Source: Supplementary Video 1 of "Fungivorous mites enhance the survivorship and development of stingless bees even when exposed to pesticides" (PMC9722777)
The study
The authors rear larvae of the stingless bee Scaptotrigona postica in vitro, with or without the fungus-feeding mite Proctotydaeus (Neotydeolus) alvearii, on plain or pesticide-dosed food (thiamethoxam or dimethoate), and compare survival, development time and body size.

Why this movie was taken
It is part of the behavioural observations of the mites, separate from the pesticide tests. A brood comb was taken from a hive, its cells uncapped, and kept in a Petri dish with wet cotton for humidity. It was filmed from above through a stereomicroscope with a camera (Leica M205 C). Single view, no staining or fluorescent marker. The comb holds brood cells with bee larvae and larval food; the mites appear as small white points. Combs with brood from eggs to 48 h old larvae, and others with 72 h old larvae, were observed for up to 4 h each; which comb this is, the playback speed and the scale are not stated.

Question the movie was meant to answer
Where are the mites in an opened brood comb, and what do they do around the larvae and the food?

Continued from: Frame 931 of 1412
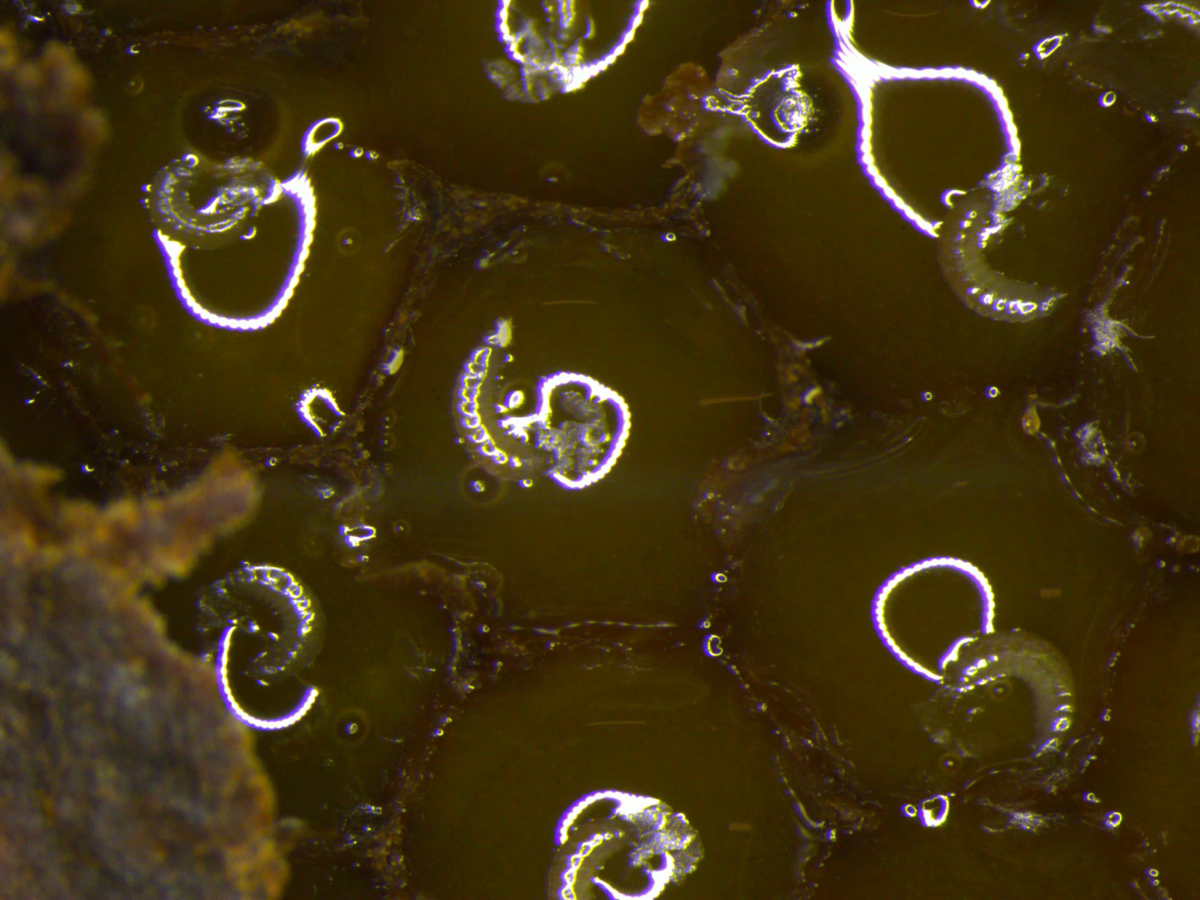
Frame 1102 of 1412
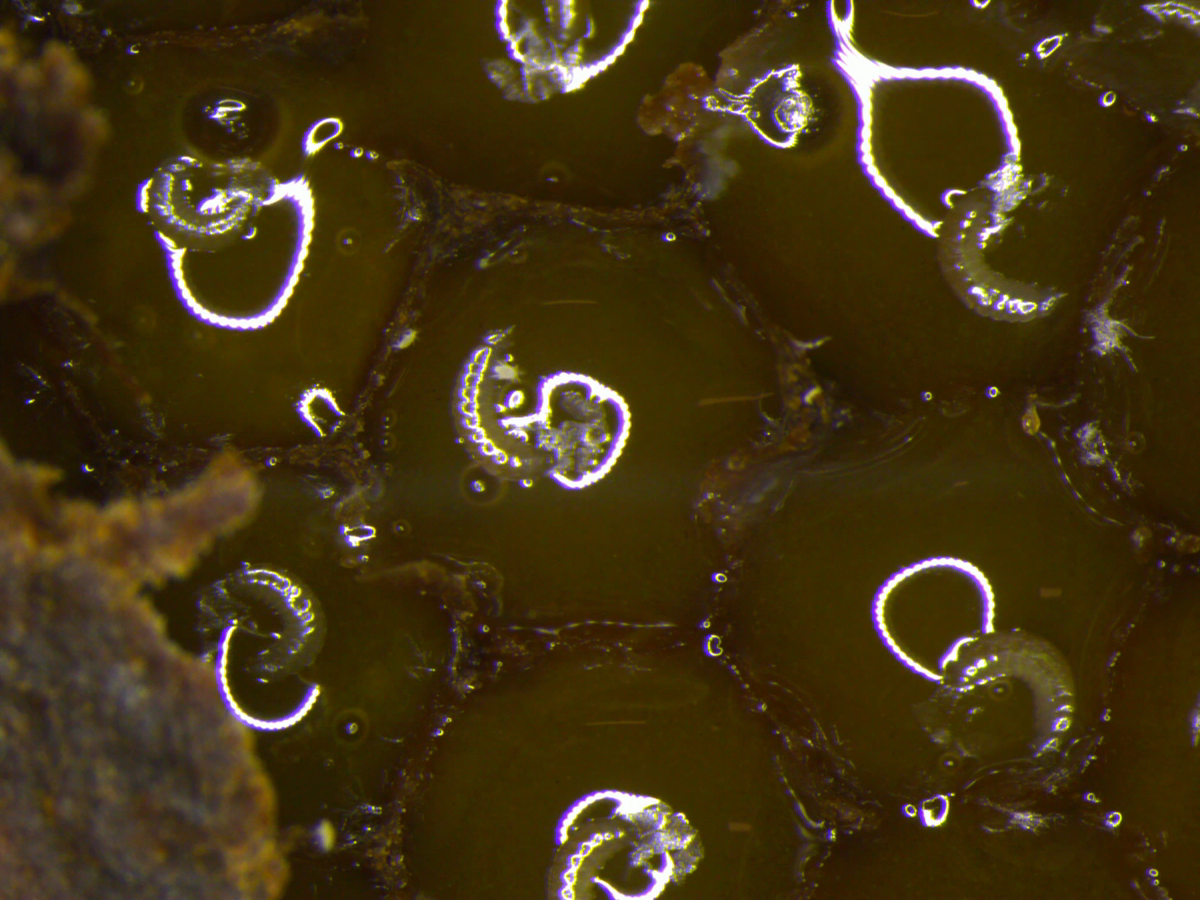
The mite on the central larva turns back from its dead end. It stays at the tip for most of the interval, only shifting, then late on walks down the inner side of the curve toward the debris. By the end it lies off the row of segment reflections, on the inner flank or the food film beside it; the view from above cannot separate these. The tip it left shows no visible wound and its host keeps its posture, which favours probing or grazing surface films over feeding on the larva, though mouthparts remain unresolved.

The mite on the shared partition keeps walking back along the wall in small steps, most of a body length in all, then stops. Beside the lower larva's cell, the pale body leaves the shelter of the flap early, by about frame 970, sharpens into an oval and turns in place, which makes it a mite. The rim mite, tucked at the wax corner, ventures a short way back along its wall around 1009–1054 and withdraws.

The lower larva repeats its bout, with the bright arc beside its free end from about 1009 to 1054. The bubble-side larva holds its tight curl through that bout, so the two larvae are not simply responding to one shared disturbance. Late on, a meniscus builds along the bubble-side larva's outer flank, so a slight roll or rise probably re-wets that side.

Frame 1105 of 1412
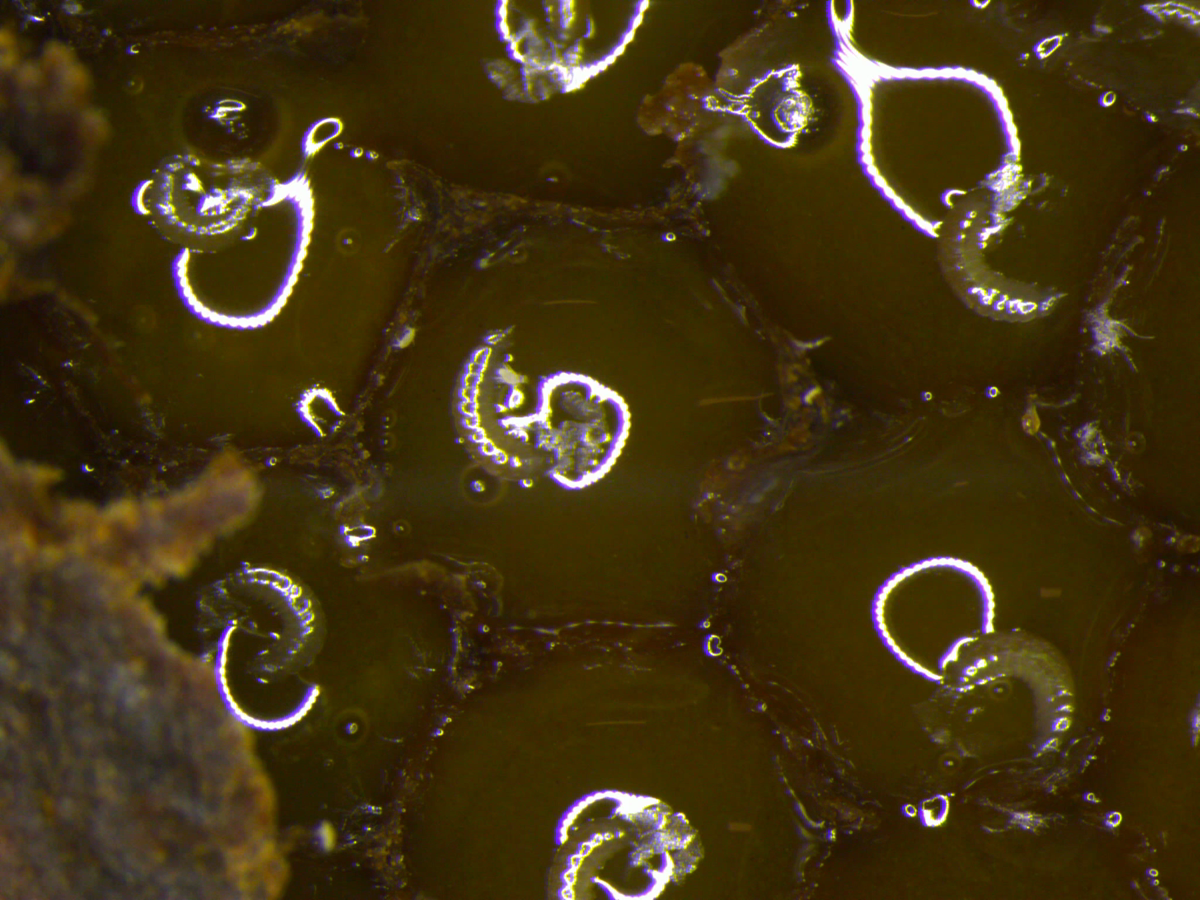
The bubble-side larva rearranges its contact with the food while it stays tightly curled. The liquid link between its flank and the large food edge lets go, so that edge now ends cleanly at the body. The outer-flank meniscus bulges into a wider arc, and a new bright patch forms inside the curve as the segment reflections break up. Wetting changes on opposite sides at once favour a small roll or dip of the trunk over travel, probably from muscle contraction. These few frames span a single step of the recording, so its speed is unknown. Swallowing could contribute, but no mouthparts are visible.

The mite by the central larva continues its return, turning and advancing a fraction of a body length toward the small ring and debris. It remains inside the larva's curve, clear of the row of segment reflections, so it may be walking on the food film or the lower flank. Its host does not visibly respond, and the mite on the shared partition barely moves.

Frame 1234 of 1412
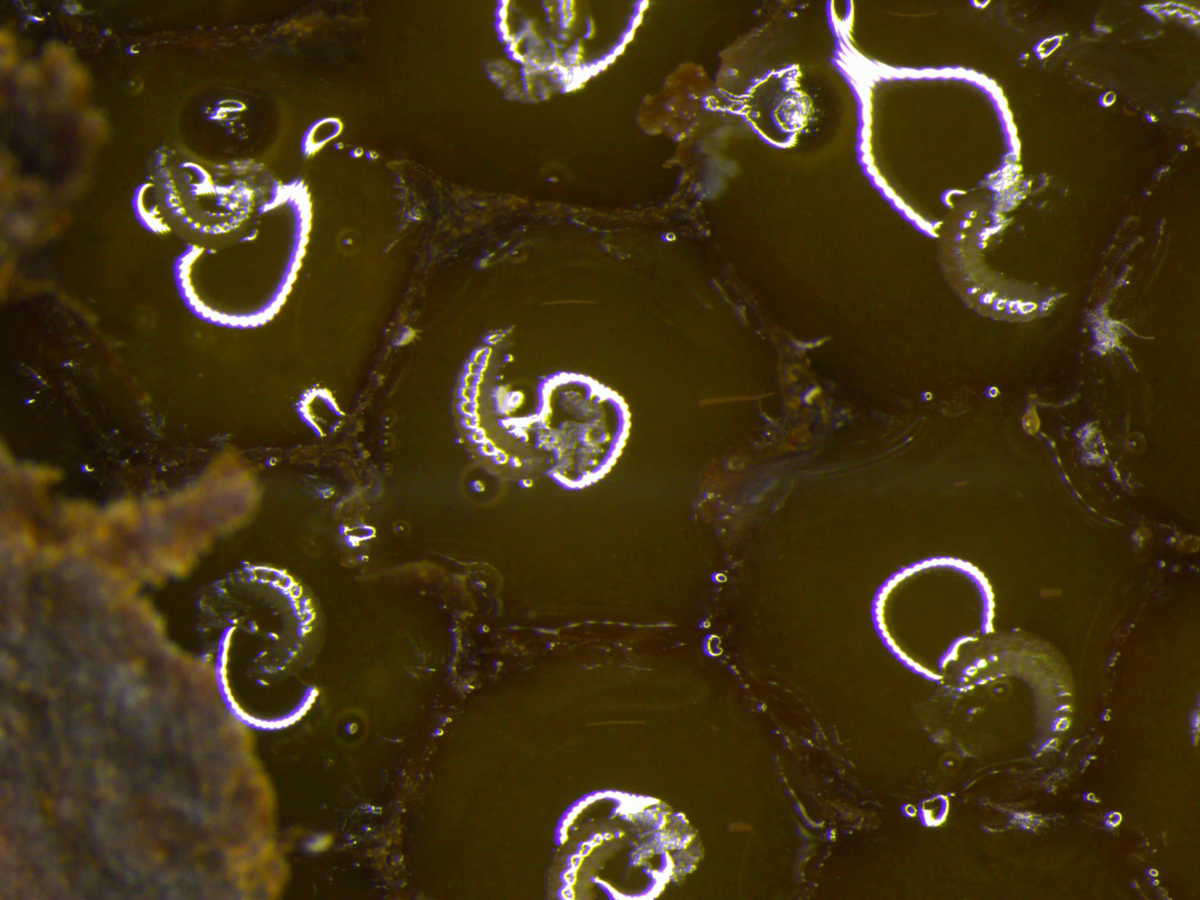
The bubble-side larva opens its tight curl again. Its outer end begins to straighten early in the interval and goes on in steps until it lies free beside the bubble, away from the crumpled material, while the other end stays put; it opens less far than before. A hooked meniscus forms inside the curve early on as the outer-flank meniscus grows, and the liquid link to the small loop thins. Another reversal fits slow, alternating body-wall flexion that keeps redrawing where food wets the cuticle. It may stir or reach fresh food, but feeding is not resolved.

The mite by the central larva creeps on a fraction of a body length, reaches the small ring of liquid near the debris and lingers there. It could be probing that liquid edge, or be slowed by it. Its host keeps its posture.

The mite near the lower larva's cell swings its long axis and starts back toward the flap it came from. The mite on the shared partition turns slightly without travelling.

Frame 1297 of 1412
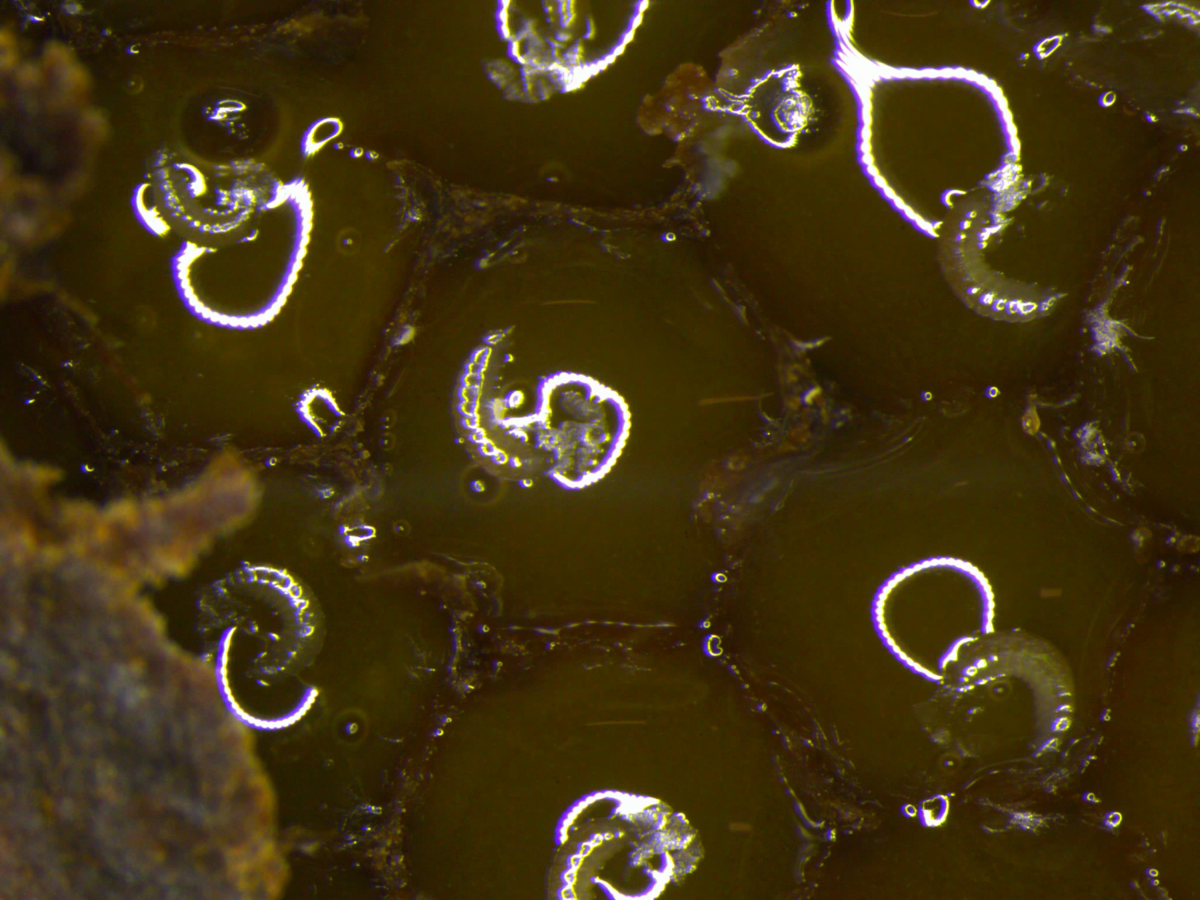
The bubble-side larva goes through another passing change in immersion, this time with little bending. Early on, its outer-flank meniscus spreads and joins the large food edge, while the hook inside its curve lengthens toward the crumpled material. Both contacts persist through mid-interval, then let go together late on: the flank meniscus is separate again, the hook is short and rounded, and the inner segments stand out. Joint wetting and release on opposite flanks fits the trunk dipping or rising slightly and then returning, probably by body-wall contraction. Because the outer end hardly moves, such shifts need not accompany opening or curling. They could go with feeding or breathing, but neither is visible.

The mite by the central larva stays at the small liquid ring, moving only around its edge on the side facing the larva's inner flank. It could be probing or grazing the film there, or be hindered by it. Its host keeps its posture, and the mite on the shared partition at most turns slightly.

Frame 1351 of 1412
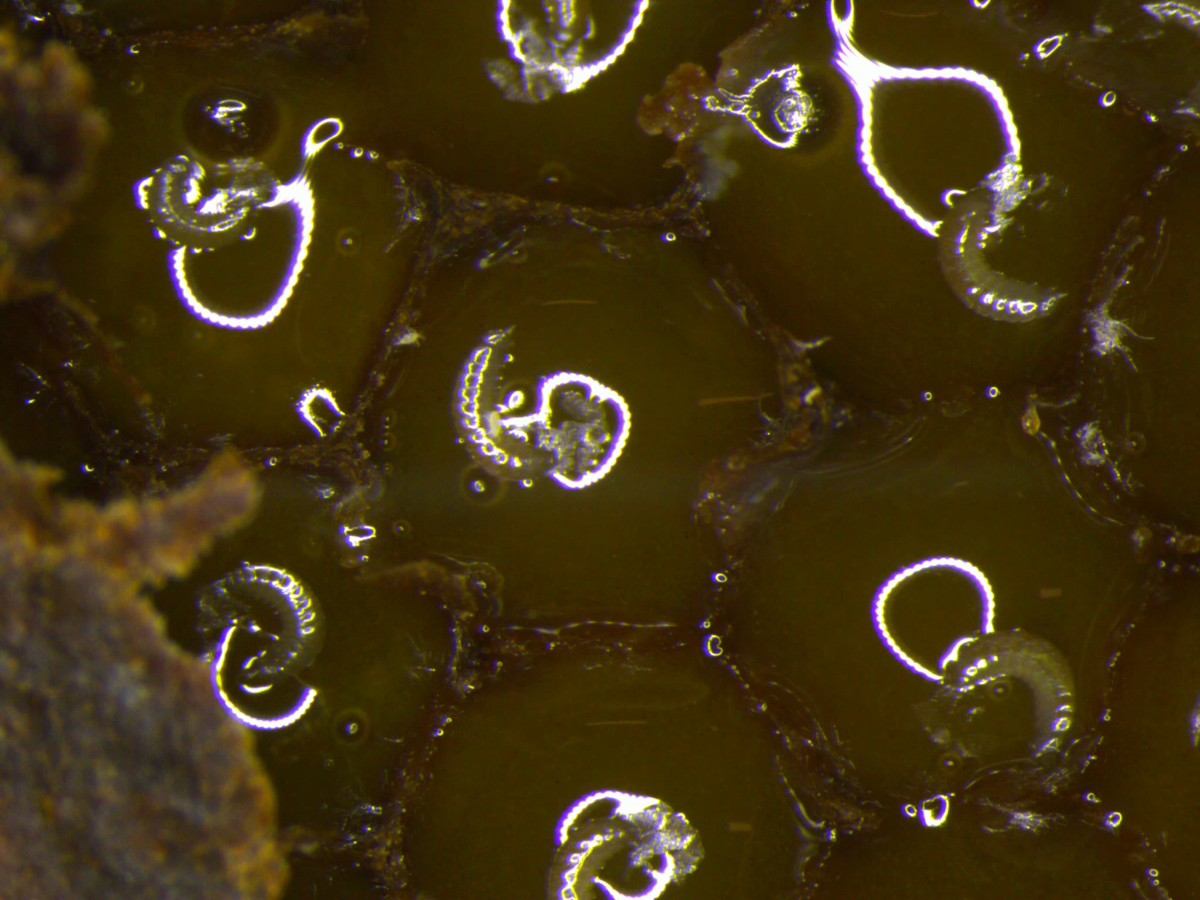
The bubble-side larva starts to curl again. Its outer end bends inward in steps, most clearly in the second half of the interval, until it lies near the air bubble once more. As it curls, the flank meniscus shrinks to a small loop, the hook inside the curve breaks up, a bright patch spreads toward the crumpled material, and the liquid link to the small loop thickens. This is its third return toward a tight C, so the larva alternates between opening and curling rather than drifting, and the wetting changes largely follow the bending. Stirring or reaching fresh food would fit, but no mouthparts are visible.

The larva below also stirs: a small reflection appears early beside its free end and lengthens into an arc, as in its earlier bouts. With no mite visible on it, this again looks spontaneous.

The mite by the central larva edges away from the liquid ring and comes to rest against its host's inner flank, nearer the debris. It was therefore not trapped by the ring, and the host does not pull away. The mite on the shared partition pivots across the wall without travelling, perhaps probing the cerumen.

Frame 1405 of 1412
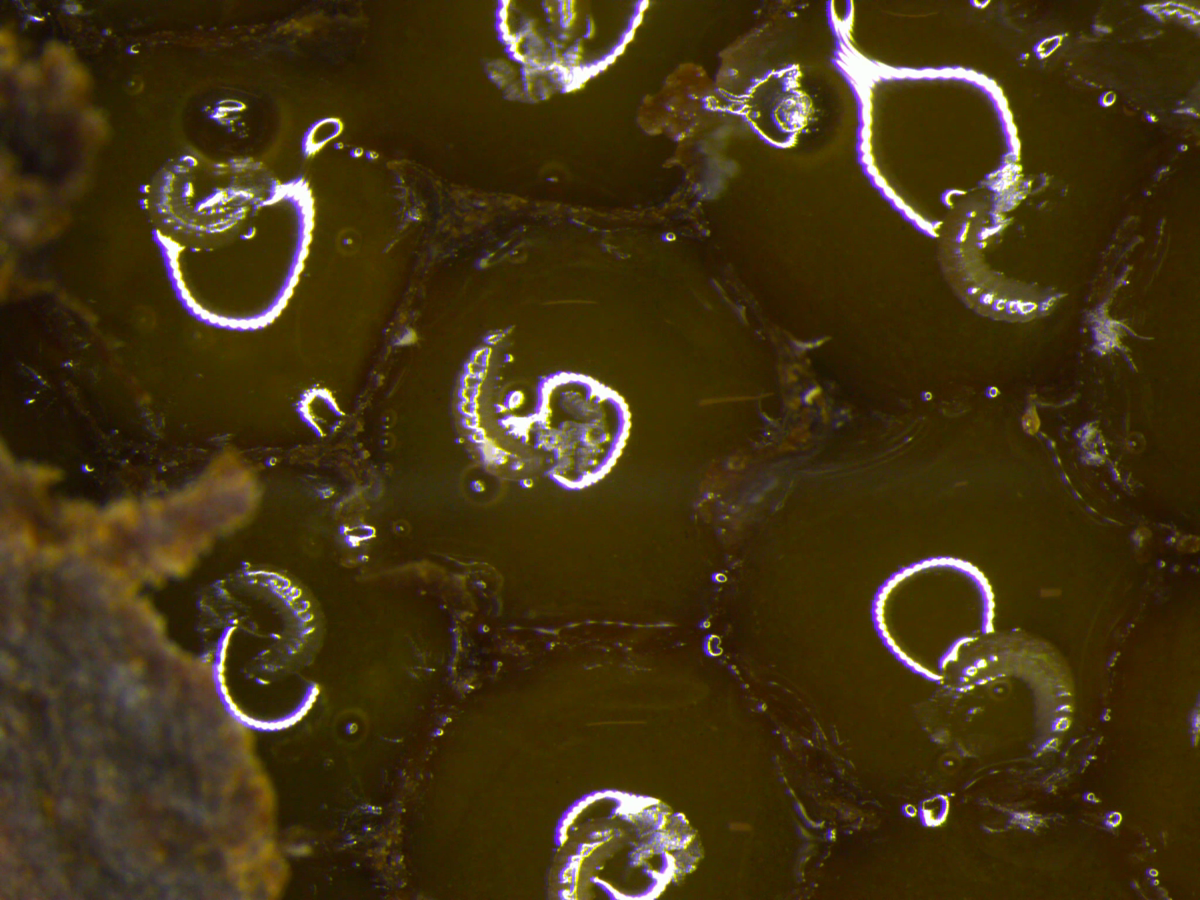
The mite on the central larva returns to its host's exposed body and almost closes its circuit. It shifts only slightly against the inner flank at first, then crosses the row of segment reflections and moves, with the largest step late in the interval, to the curved part nearest the debris, where its excursion began. This out-and-back use of the larva supports searching or brief surface grazing more than attachment to feed on it. The recrossed cuticle shows no visible wound and the host keeps its curve, though mouthparts remain unresolved.

The bubble-side larva completes its return to a tight curl. Its outer-flank meniscus breaks into small spots, and around mid-interval the large food edge climbs farther along that flank as the bright patch inside its curve thins, so the wetting line moves as the body bends.

The larva below loses its arc late in the interval and its segment reflections weaken, suggesting it settles back after its own bout. The mite on the shared partition only turns, and the one near the lower larva's cell is now a dim shape slipping back toward the flap.

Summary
Each opened cell holds a small *Scaptotrigona postica* larva at the surface of a nearly full provision, in effect its whole larval food supply. Mites use the walls, debris and one larva as footing around that food. The movie advances in held stills and its playback speed is unknown, so times are frame numbers and real speeds cannot be read. Five mites were seen moving. One walked down the shared partition to about 380, slowly turned about by 880 and walked back until about 1100. One on the opposite margin came out by 199, paused, reversed at 481 and vanished where it had appeared by about 670. One followed the central cell's upper rim to a wax corner by 595. One left cover beside the lower larva's cell around 931–970 and was slipping back by 1405. The fifth was in the crumpled material from frame 1, mounted the central larva by 451, paused on its outer flank around 634, and reached the far tip by 931. It turned back by 1102, lingered at a liquid ring around 1234–1297, and returned to the debris-side curve by 1405. The larva kept its posture, with no visible wound. The bubble-side larva moved far more: it opened early, curled by 325, opened by 694, curled by 931, opened partly by 1189 and was curled again at 1405. The larva below stirred in four bouts (103–157, 607–670, 1009–1054, 1306–1390), with no mite visible on it.

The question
The movie answers this partly. It clearly shows mites on the cell partitions (373, 1102, 1405), in the crumpled material beside a larva (1, 373) and against or on that larva's body (478–931, 1405). They walk, turn and pause, and often go back the way they came. None was clearly seen on open food, although around 1102–1297 one lay on either the food film or the larva's lower flank. The lack of visible injury or defence argues against obvious attack. Whether mites graze fungi, take food or merely search is unanswered, because mouthparts and fungi are not resolved. Only one mite was followed on a larva.

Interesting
First, two larvae move in repeated bouts, one opening and curling, the other raising a liquid arc beside its free end, while most neighbours stay nearly still. Their bouts do not keep step, so a shared jolt is an unlikely cause. This could be feeding, ventilation or stirring of the food. The movement is clear, its function is not. Side-view filming of the mouthparts and spiracles, with dyed food and known frame times, would separate these.

Second, the central larva tolerated a long mite visit without visible recoil. Its segment reflections did change at times, but similar changes came before the mite mounted it. Its touch response may be weak, or the mite too light to trigger it. I am fairly sure of the missing response, but this is one larva and it was rather inactive. Touching larvae with calibrated filaments, and comparing their movement with and without mites, would test this.

Third, several mites retraced their own paths, and one used probable eggshell or shed cuticle to reach a larva. This suits searching of small patches, perhaps for fungi. In *S. depilis*, larvae must eat a brood-cell yeast (PMC5773678), and other fungi from the cells help or hinder it (PMC6657851), so grazing could help or harm the bee depending on what is eaten. This is tentative. Removing the debris, culturing fungi from it and the walls, and sequencing mite gut contents would show which.

